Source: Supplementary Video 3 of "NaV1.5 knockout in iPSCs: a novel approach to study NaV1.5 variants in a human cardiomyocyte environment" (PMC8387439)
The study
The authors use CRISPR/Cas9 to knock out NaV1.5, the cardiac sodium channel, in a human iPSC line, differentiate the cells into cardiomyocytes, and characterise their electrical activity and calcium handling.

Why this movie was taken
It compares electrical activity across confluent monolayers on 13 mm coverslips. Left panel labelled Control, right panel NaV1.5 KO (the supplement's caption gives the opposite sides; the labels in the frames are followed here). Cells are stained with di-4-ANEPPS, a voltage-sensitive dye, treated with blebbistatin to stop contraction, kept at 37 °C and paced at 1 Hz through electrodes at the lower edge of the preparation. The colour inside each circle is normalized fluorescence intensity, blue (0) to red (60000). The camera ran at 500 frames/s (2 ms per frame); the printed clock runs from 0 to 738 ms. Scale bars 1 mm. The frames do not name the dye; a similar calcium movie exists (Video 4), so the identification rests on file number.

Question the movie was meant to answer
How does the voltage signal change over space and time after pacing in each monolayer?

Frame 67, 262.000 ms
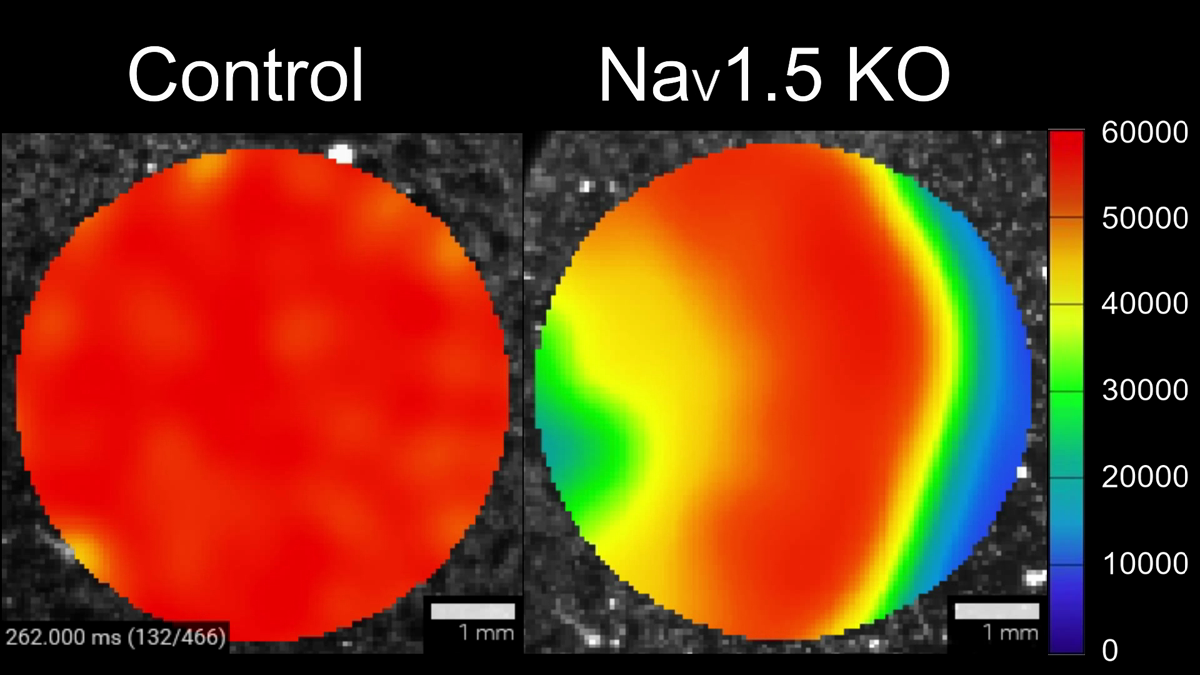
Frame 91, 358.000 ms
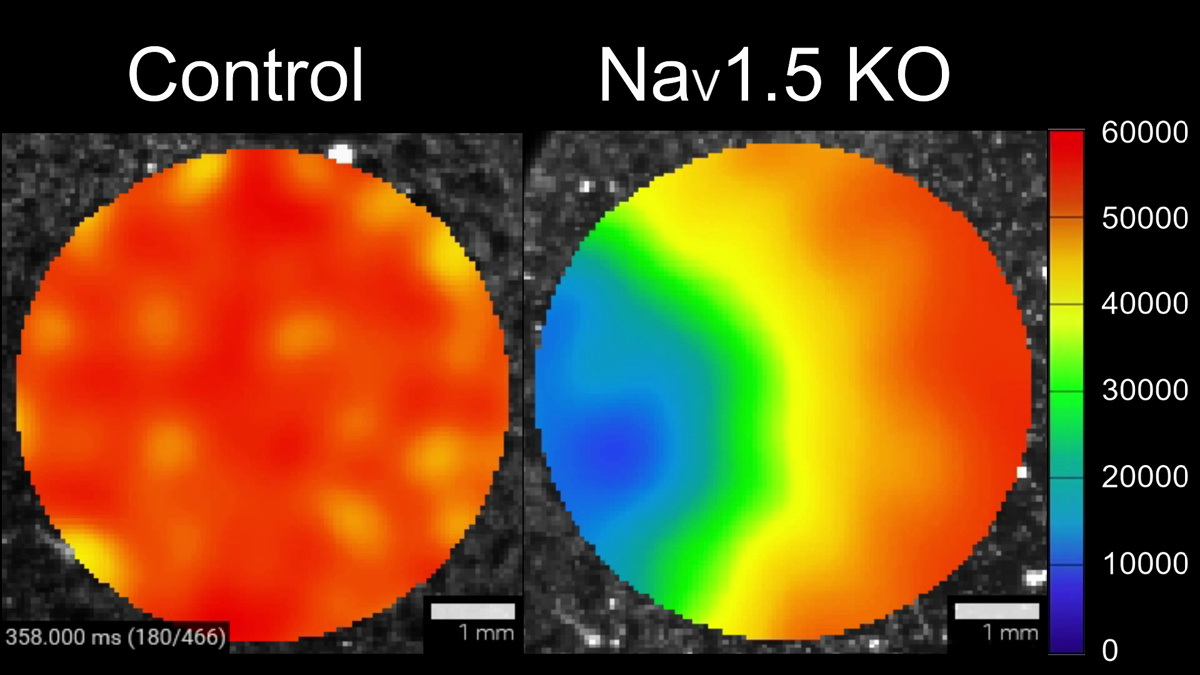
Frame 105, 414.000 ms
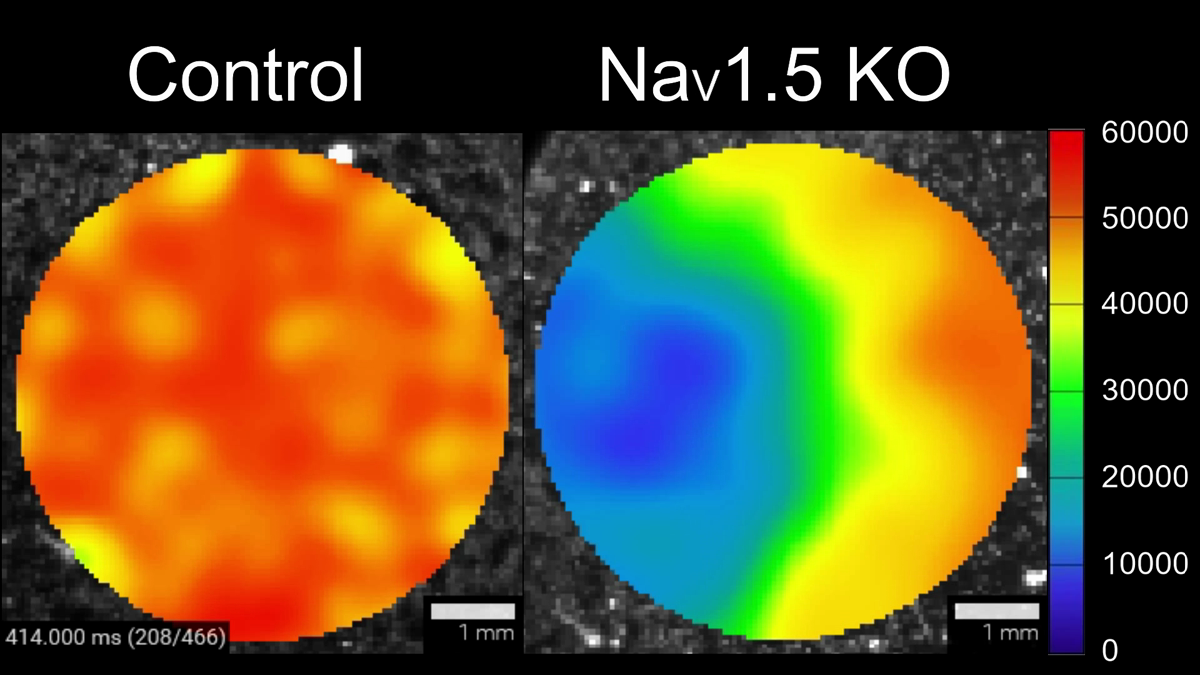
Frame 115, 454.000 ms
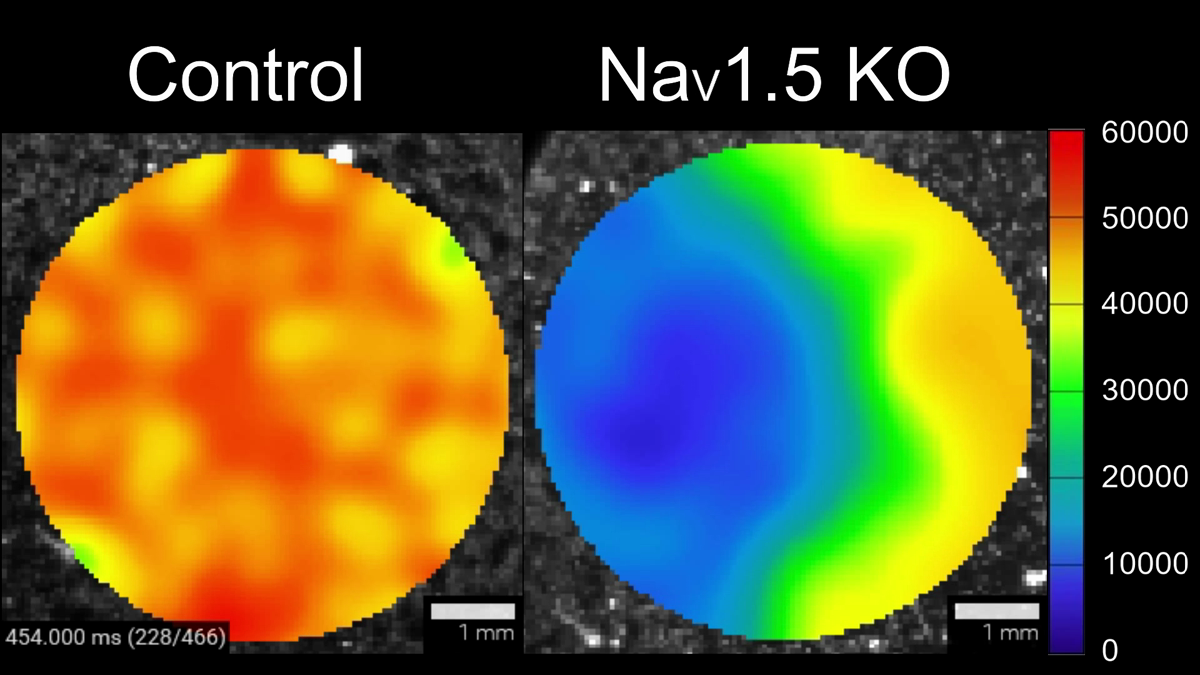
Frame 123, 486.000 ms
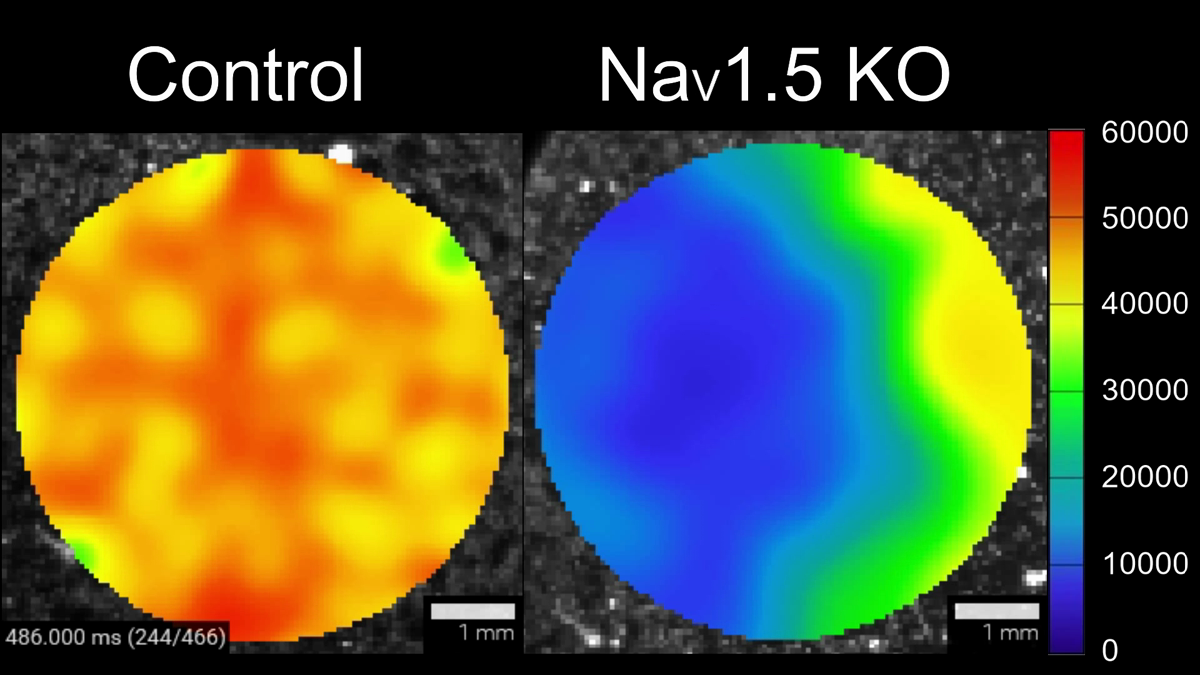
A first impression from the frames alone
Knockout action potentials last only a little over a third as long as the control's. Seen: half-amplitude duration is about 200 to 275 ms across the knockout and about 610 ms mid-control. The excited stretch is therefore near 5 mm in the knockout, against tens of millimetres in the control. Established: the same laboratory reports longer action potentials in knockout cells under patch clamp (PMC10544896), so the direction here is unexpected. Inference: loss of late sodium current alone is a doubtful cause; differing cell type, maturity, clone or potassium and calcium currents are as likely with one sheet of each. A wavelength this short would favour re-entry in larger sheets, though none appears.

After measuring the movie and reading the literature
Knockout heart-cell sheets have shorter electrical pulses
In the one pair of heart-cell sheets shown, the sheet lacking its main sodium channel stays excited for about 225 ms against about 590 ms in the normal sheet; the paper already reports and plots this shortening, though on average it is much smaller.

What cannot be tested comes first. This is one control sheet and one knockout sheet, one beat each, with no rescue, no second voltage movie and no view of the preceding beat. The cause of the difference is therefore open.

The difference itself is real. A cardiac action potential lasts as long as inward currents outweigh potassium currents. Decoded with the movie's colour bar, the control's half-amplitude duration is 587 ms and the knockout's 224 ms; 4,416 of 4,416 knockout points are shorter than the shortest control point. The control is clipped for about 164 ms, but at a 40,000 threshold its median is still 560 ms. Simulated blur leaves half-duration almost unchanged. The clock is printed only on the control panel, yet both panels give velocities near the published ones, 13.0 and 2.2 cm/s, which supports a shared clock and the frame labels over the caption's. The calcium movie agrees in direction, 481 against 629 ms.

The finding is not new. The paper states that optical action potentials are shortened in knockout sheets, cites this video and plots it: 356 against 489 ms at half repolarisation and 421 against 585 ms at 80%, at 1 Hz. It also reports longer action potentials in dissociated knockout cells, calls the results contradictory, and suggests that isolated cells and a coupled sheet behave differently. The first reader's surprise is the authors' own; the later paper that reader cites refers back to this study.

The movie adds a caution. Group means differ 1.37-fold, this pair 2.6-fold. The knockout sheet lies below every plotted knockout point, about 295 ms at the lowest, and the control near the top of its range. 'A little over a third' describes this pair, not the genotype. A slowed knockout clock could explain the gap only at velocities of 1.67 cm/s or less, which is unlikely. A short preceding interval cannot be excluded.

The excited length is about 5 mm here, by multiplication, and about 8.7 mm from the paper's means, against roughly 51 mm in controls. Short wavelengths favour re-entry in principle (established knowledge); none is seen in a field about 6 mm across. Duration lengthens along the knockout wave, but unevenly: 36-40 ms in two rows, 8-16 ms in two, none in the top row.

On mechanism, late sodium current is a weak sole cause, because single knockout cells show longer action potentials and adding wild-type channel back gave shorter ones than control. Calcium current is reported unchanged. Rescued sheets, and patching cells within mapped sheets, would decide. Verdict: real, already reported, low novelty.

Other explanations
1. Saturation or normalisation. Rejected as the cause: control median 560 ms at the 40,000 level. About 2%.
2. Spatial smoothing shortens the knockout pulse. Rejected: simulated half-duration is unchanged up to 0.6 mm blur and slightly lengthened at 1 mm. About 1%.
3. Different time base in the knockout panel. Reaching 295 ms needs a 1.32-fold stretch and lowers velocity to 1.67 cm/s; reaching the mean of 356 ms needs 1.59-fold and 1.38 cm/s. Both are below the published mean of 2.43, and about at or under the lowest plotted points (read by eye). About 5%; it changes the size, not the direction.
4. Swapped labels, as in the caption. Rejected: only the frame labels fit the paper's velocities. About 1%.
5. Calcium movie mislabelled as voltage. Rejected: Video 4 climbs slowly to a rounded peak, this one rises fast to a plateau. About 2%.
6. Premature or faster knockout rhythm. No second upstroke up to 738 ms, and plotted knockout durations stay near 300 ms or more at 1.5 Hz. The preceding interval is unseen. About 10% as a contributor to the extreme size.
7. Batch, clone, maturity or cell type. The authors report similar cell-type proportions (data not shown) and similar calcium current, but no rescued sheets. Open, about 35% as a contributor.

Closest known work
PMC8387439 (opened): the source; same finding with more sheets and a smaller mean difference.

PMC10544896 (opened in passages): same laboratory, myotonic dystrophy cells. It cites the source for longer patch-clamp action potentials in knockout cells, and finds longer optical durations with slow conduction in ventricular sheets. There Nav1.5 is reduced and mis-spliced, not absent.

PMC7844414 (opened in passages): myotonic dystrophy cells with slower conduction; APD longer in atrial-like cells, unchanged in ventricular-like ones.

PMC7642519 (abstract seen; keyword search gave no match): SCN5A S1812X, slower upstroke and conduction; its APD result was not established here.

Five searches returned no other mapped Nav1.5-null human monolayer. What is left as new: only the per-sheet extremes and an uneven duration gradient in one sheet.

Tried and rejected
Rejected as causes: saturation, decoding error, spatial blur by simulation, repeated frames, swapped labels and mismatched clock by velocity, mislabelled calcium movie by trace shape.

Narrowed by my own test: the claim that duration lengthens along the knockout path does not hold in every row.

Against the reported size: the movie's knockout lies below all plotted knockout sheets.

Not used: Video 4 control velocity (27.8 cm/s from noisy activation times, not credible). Videos 1 and 2 are phase-contrast with no voltage signal and were not opened. Supplement images could not be displayed.

